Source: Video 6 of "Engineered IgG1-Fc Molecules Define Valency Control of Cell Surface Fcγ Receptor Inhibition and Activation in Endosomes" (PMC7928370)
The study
The authors add engineered molecules carrying a set number of IgG1 Fc domains to human THP-1 monocytic cells, differentiated toward macrophages with PMA, and use live imaging to follow these molecules, the Fcγ receptors they bind and the signalling kinase Syk.

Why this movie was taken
It is one of a set comparing Fc molecules with one, three or five Fc domains. Here the cells received 100 µg/ml PentX, the five-Fc molecule, labelled with Alexa Fluor 488 (AF488); it marks where PentX is, including PentX docked to Fcγ receptors. The cells also express Syk-mScarlet, which reports where Syk is; Syk recruitment to receptors is taken as a sign of their activation. TIRF microscopy shows mainly the adherent plasma membrane and a thin layer above it. Left panel: PentX-AF488; middle: Syk-mScarlet; right: merge, PentX green and Syk magenta. 100 frames, 0.120 s apart, about 12 s in all. Scale bar 5 µm.

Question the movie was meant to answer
How are PentX and Syk distributed at the adherent cell surface, how do their signals change over time, and what relation, if any, do they have to each other?

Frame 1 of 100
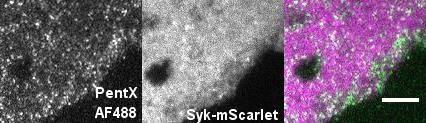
This is the adherent underside of a macrophage-like THP-1 cell, where Fcγ receptors in the plasma membrane meet the cytosolic kinase Syk. From other work, receptors drawn together by multivalent Fc are phosphorylated on their ITAMs by Src-family kinases; Syk docks there through its paired SH2 domains and relays signals toward phagocytosis, cytokine release and internalisation. PentX, with five Fc domains, could hold several receptors together, and the movie asks whether such assemblies gather Syk and how long they last.

PentX has already reached this membrane: it forms many small puncta, probably receptor-bound clusters, across the footprint and most densely along the cell margin, while the bare glass carries little. Syk instead fills the footprint as a nearly even, faintly mottled haze, as expected of a large cytosolic pool, which could mask modest recruitment. Some PentX puncta overlap Syk signal, but against that haze overlap alone does not show binding. At the margin PentX outweighs Syk, perhaps because the thin edge holds little cytosol.

Syk is missing from one rounded gap inside the footprint, where PentX is also sparse except around parts of the rim. The membrane there has probably lifted off the glass, though a true opening in the cell sheet is possible.

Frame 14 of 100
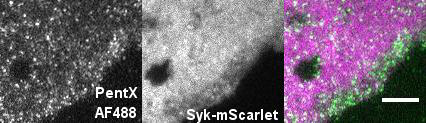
Over about 1.6 s most PentX assemblies stay where they are. Roughly five in six of the puncta present at the start are still within about 0.2 µm of their places, which free diffusion in the membrane would not allow. The receptor-bound assemblies are therefore probably tethered by the cortex or held by contact with the glass. Much of the flicker between single frames is noise over this fixed pattern, and the margin stays rich in PentX with no net loss or coalescence.

A few Syk spots near the margin stand above the haze and recur at the same sites. The brightest lies within about 0.2 µm of a PentX punctum and loses more than half its excess during the interval while PentX remains. That could be brief docking that ends before the ligand leaves, but PentX is so dense here that chance overlap or a small membrane movement would look similar.

The Syk-poor strip along the margin deepens slightly, from about 62% to 57% of the interior level, and looks a little broader. PentX remains bright there, which argues against the membrane lifting off the glass and favours a thin edge holding little cytosol. The interior gap barely changes, so it is no fleeting ruffle.

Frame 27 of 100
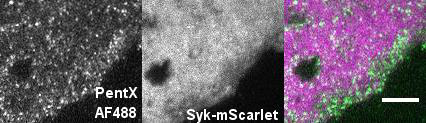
Over these 1.6 s the adherent membrane holds a steady state. About five in six PentX puncta keep their places through the interval and about three-quarters of those seen at the start are still there, so most assemblies are held rather than diffusing. A minority move or turn over: one bright interior punctum vanishes near frame 17 as another appears about 0.6 µm away, probably a hop, although a loss and a separate arrival would look the same. No growing clusters or clearing appear, so any internalisation is too slow or too sparse to show.

Syk forms no strong spot that lasts with PentX. Averaged over the interior puncta, though, Syk is about 2% higher at PentX than just beside it, too little to see at any one punctum. Weak docking, membrane lying slightly closer to the glass, or a trace of AF488 signal in the Syk channel could each give this. The haze dims by about 7%, in the interior and the marginal strip alike, which fits bleaching better than Syk relocating.

The Syk-poor margin stays at its slightly lower level without progressing.

A faint Syk-poor ring, roughly 2 µm across with a brighter centre, recurs in place in the interior, so it is a real structure rather than noise. It is probably an organelle or an actin-rich adhesion excluding cytosol, though neither is labelled. The larger gap keeps its notched shape, suggesting a stable feature of the footprint.

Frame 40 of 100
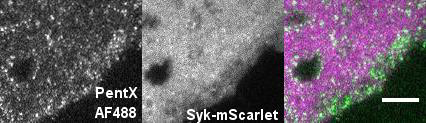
The adherent membrane remains in steady state over these 1.6 s, with nearly four in five PentX puncta holding their places. A bright clump in the interior and a row of puncta farther inward are the easiest to follow, but they are typical rather than exceptional. The cortex, a membrane fold or contact with the glass could hold them; nothing labelled here separates these.

The clearest change is a bright PentX assembly that appears on the rim of the large gap, opposite the notch, within about a second of frame 30 and then stays. It may have moved in along the membrane, bound from the medium, or come into view as the membrane settled nearer the glass.

From about frame 31 a small Syk spot brightens in the interior within about 0.3 µm of a PentX punctum that hardly changes. It could be local docking, but a Syk-bearing vesicle or a dip of cytosol toward the glass would look the same. At most PentX puncta no separate Syk spot can be seen, and overlap in the merge can come from PentX lying over the haze.

PentX also recurs along the notched side of the gap, where Syk is low. Some membrane there probably still lies near the glass with little cytosol behind it, as proposed for the margin. The interior Syk-poor ring stays in place.

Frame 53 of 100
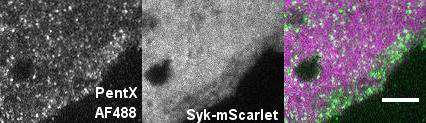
At the inner side of the PentX-rich margin, Syk gathers briefly into one clear spot within about 0.2 µm of a bright PentX punctum. The spot is strongest at about frames 41–50 and fading by the last frames, whereas PentX there stays nearly constant. Because PentX does not change, leakage of its signal cannot explain the rise and fall. Brief Syk docking at a receptor assembly is possible, but so is a passing vesicle or a small movement of cytosol toward the glass, and a single close pair cannot settle it. The interior Syk spot seen earlier also persists through much of the interval, again close to a steady PentX punctum.

The Syk-poor band looks slightly wider along one stretch, where its inner fringe loses a little Syk while the cell's outer edge holds still. Syk within the band keeps the same share, about 57% of the interior level, so the PentX-rich zone is not losing Syk faster than the rest; the overall dimming is mostly bleaching.

The bright interior PentX clump keeps its place and brightness, and about two-thirds of the puncta seen at the start are still in position. These assemblies are therefore held for at least 6 s. The faint Syk ring and the large gap are essentially unchanged.

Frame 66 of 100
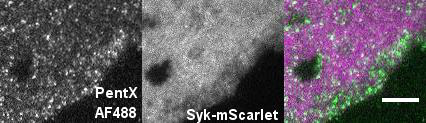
Cytosol thins locally at one site while most of the adherent membrane stays unchanged. The centre of the interior Syk-poor ring, nearly as bright as its surroundings at first, falls to about 85% of their level from about frame 57 and stays there, so the ring becomes a patch about 2 µm across. PentX puncta remain around and over it, so the membrane is probably still near the glass. An organelle or dense actin pressing closer to the membrane could displace the cytosol; without a marker an actin-rich adhesion remains possible.

Two bright PentX puncta in the margin that had held their places since the start disappear, near frames 57 and 63, each within about half a second. Dispersal, bleaching, release or a move out of the TIRF layer could each do this, and no distinct Syk spot marks either loss. Such turnover is somewhat faster in the margin than in the interior: by about frame 53 a little over half of the original marginal puncta were still in place, against about 70% inside.

The marginal Syk-poor band persists without deepening. PentX along the side of the large gap facing the margin stands out in the last frame, but this is within its usual flicker. The strongest large-scale relation remains regional: PentX is dense where Syk is low.

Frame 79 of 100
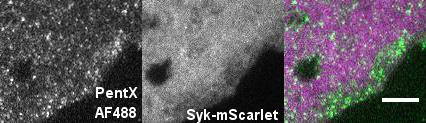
The system shows no PentX-driven gathering of Syk, and its edge is steady. The Syk-poor band keeps its extent and its share of Syk, about 57% of the interior level, while the cell outline holds and PentX fills the band as many small puncta. A thin edge or dense cortical actin probably keeps cytosol away from this adherent membrane.

One bright PentX punctum beside the interior patch keeps its place for the whole 1.6 s, as it has since the start, so it is probably a large or tethered receptor assembly. More than four in five other puncta stay put as well. It looks mixed in the merge, but Syk forms no strong spot on it, so the haze beneath can explain most of the overlap. The clearest Syk spot of this interval, in the interior, has no comparably bright PentX punctum on it by the later frames. Small Syk gatherings therefore need not mark PentX; they may include vesicles or other adhesion and receptor sites.

The centre of the interior patch refills from about frame 70, returning it to a ring. PentX persists along the large gap's rim, and a new punctum begins to appear by the notch near frame 75, so cytosol is not retreating further at either site.

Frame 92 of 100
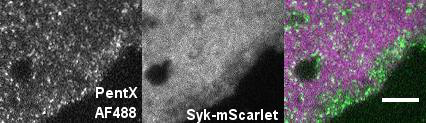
The adherent membrane stays in steady state, and the tethered PentX punctum beside the interior structure holds. It dims by about a quarter around frames 86–90 but never leaves its place, so its assembly has now been held for about 11 s. Most others are equally stable, with nearly nine in ten puncta keeping their positions over this interval. Such fixity suggests attachment to the cortex or trapping against the glass rather than free receptor diffusion.

A minority still turn over. One PentX punctum on the rim of the large gap, opposite the notch, disappears near frame 81 after about 6.5 s in place, while the newer one at the notch strengthens. Loss could mean dispersal, bleaching or a move out of the TIRF layer, and nothing here shows which. Syk forms no strong lasting spot with either.

The interior Syk-poor structure is again a faint ring with a brighter centre and PentX around and over it. The refilling of its centre was therefore not disassembly, and an organelle or actin-rich adhesion remains plausible.

Along the margin the Syk-poor band persists and the cell outline holds, so cytosol probably remains thin behind attached membrane, with no further retreat.

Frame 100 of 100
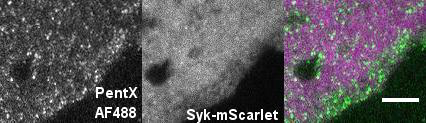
The cytosol beneath the interior membrane may be thinning again at the same site. The Syk-poor ring loses its brighter centre over the last half second and becomes a compact dark patch in the final frame, with a few PentX puncta still nearby. It looked similar around frame 66 before refilling, so this is probably one persistent structure, such as an organelle, shifting closer to and farther from the membrane. The change lasts only about four frames, and a stable actin-rich adhesion is not excluded.

The marginal Syk-poor band persists at its usual level, with a slightly softer inner border along one stretch that is probably fluctuation. PentX remains dense there. At the large gap's notch PentX has brightened, with several puncta holding their places, so more PentX has moved in or the membrane there lies closer to the glass.

After 12 s, about 60% of the PentX puncta seen at the start are still in place, while the rest have moved, faded or been replaced without net clearance. Syk stays mainly diffuse, with only a slight average excess at PentX and a few spots lasting seconds. Brief docking could still hide in the cytosolic haze, so this does not show that the receptors are silent.

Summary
PentX carries five Fc domains and can, in principle, hold several Fcγ receptors together. From other work, clustered receptors are phosphorylated on their ITAMs and then dock Syk from the cytosol. At the first frame, PentX already marks the adherent membrane of this THP-1 cell as small puncta, densest along the margin. Syk fills the footprint as a cytosolic haze and is nearly absent from one large gap.

Over 12 s the system stays close to steady state, and most PentX assemblies are held in place. Within each 1.6 s interval about four in five puncta keep their positions, and about 60% of those seen at the start are still there at the end, where chance would give about 15%. The rest move, fade or are replaced; turnover is somewhat faster at the margin. PentX shows no net clearance or growing clusters. Syk's haze dims by about 28%, similarly in the interior and at the margin, which is probably bleaching. The Syk-poor marginal band deepens slightly in the first 1.5 s and then keeps about 57% of the interior level, while PentX there stays about 1.3 times as bright as inside. An interior Syk-poor ring is present throughout; its centre darkens near 7–8 s and perhaps again at 12 s. The large gap barely changes.

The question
The movie answers this partly. It shows the distributions clearly: PentX is punctate and enriched at the margin, and Syk is diffuse and weaker there (frames 1, 53, 100). It also shows the dynamics: most PentX puncta stay put for seconds, a minority come and go (near frames 30, 57, 63 and 81), and Syk changes mainly by uniform dimming.

The relation is weak and not settled. At large scale, PentX is dense where Syk is low. At small scale, once the panels, which are offset by about 1 µm, are aligned as in the merge, Syk averages 2–3% more at interior PentX puncta than beside them. Docking, membrane lying closer to the glass or slight AF488 leakage could each cause this. A few Syk spots also appear for seconds near steady PentX puncta (frames 1–10, 31–60, 41–50), but another has little PentX by its later frames (66–80). In a companion movie of cells on an IgG-coated bilayer, the same reporter gathers into bright puncta with IgG, so recruitment of that strength would have been visible here. From other work, five-Fc molecules, but not two- or three-Fc ones, induce Syk phosphorylation and calcium flux in macrophages (PMC7109252). This movie neither shows nor excludes that: weak or brief docking, or recruitment before it began, could be missed. The three-Fc companion movie shows similarly persistent binding and at least as much small-scale overlap with Syk, so neither feature is specific to five Fc domains. No untreated cell is available.

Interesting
1. The margin keeps dense PentX above little Syk throughout. A similar Syk-poor, ligand-bright rim appears with the one-Fc molecule, so it is probably a property of the cell edge: cortical actin or a thin edge excluding cytosol, with more receptor or membrane near the glass. I am confident of the pattern but not the cause. A membrane dye, an actin marker and free mScarlet would separate these; if free mScarlet is also depleted, the exclusion is not specific to Syk.

2. The interior structure, about 2 µm across, is a lasting Syk-poor ring whose brighter centre sometimes darkens. It may be an organelle moving toward and away from the membrane, or an actin-rich adhesion. I am confident it is one structure and less sure that the centre's changes are meaningful. Organelle, actin and vinculin markers would identify it.

3. Most PentX puncta stay fixed for seconds, and a few Syk spots rise and fall beside puncta that do not change. The fixity may come from cortical tethering, endocytic sites or contact with the glass, and the Syk spots may be brief docking, vesicles or chance neighbours. I am confident of the fixity and have low confidence in the cause of the spots. Imaging the upper membrane, actin disruption, a clathrin marker, and a Syk mutant with disabled SH2 domains would test these.

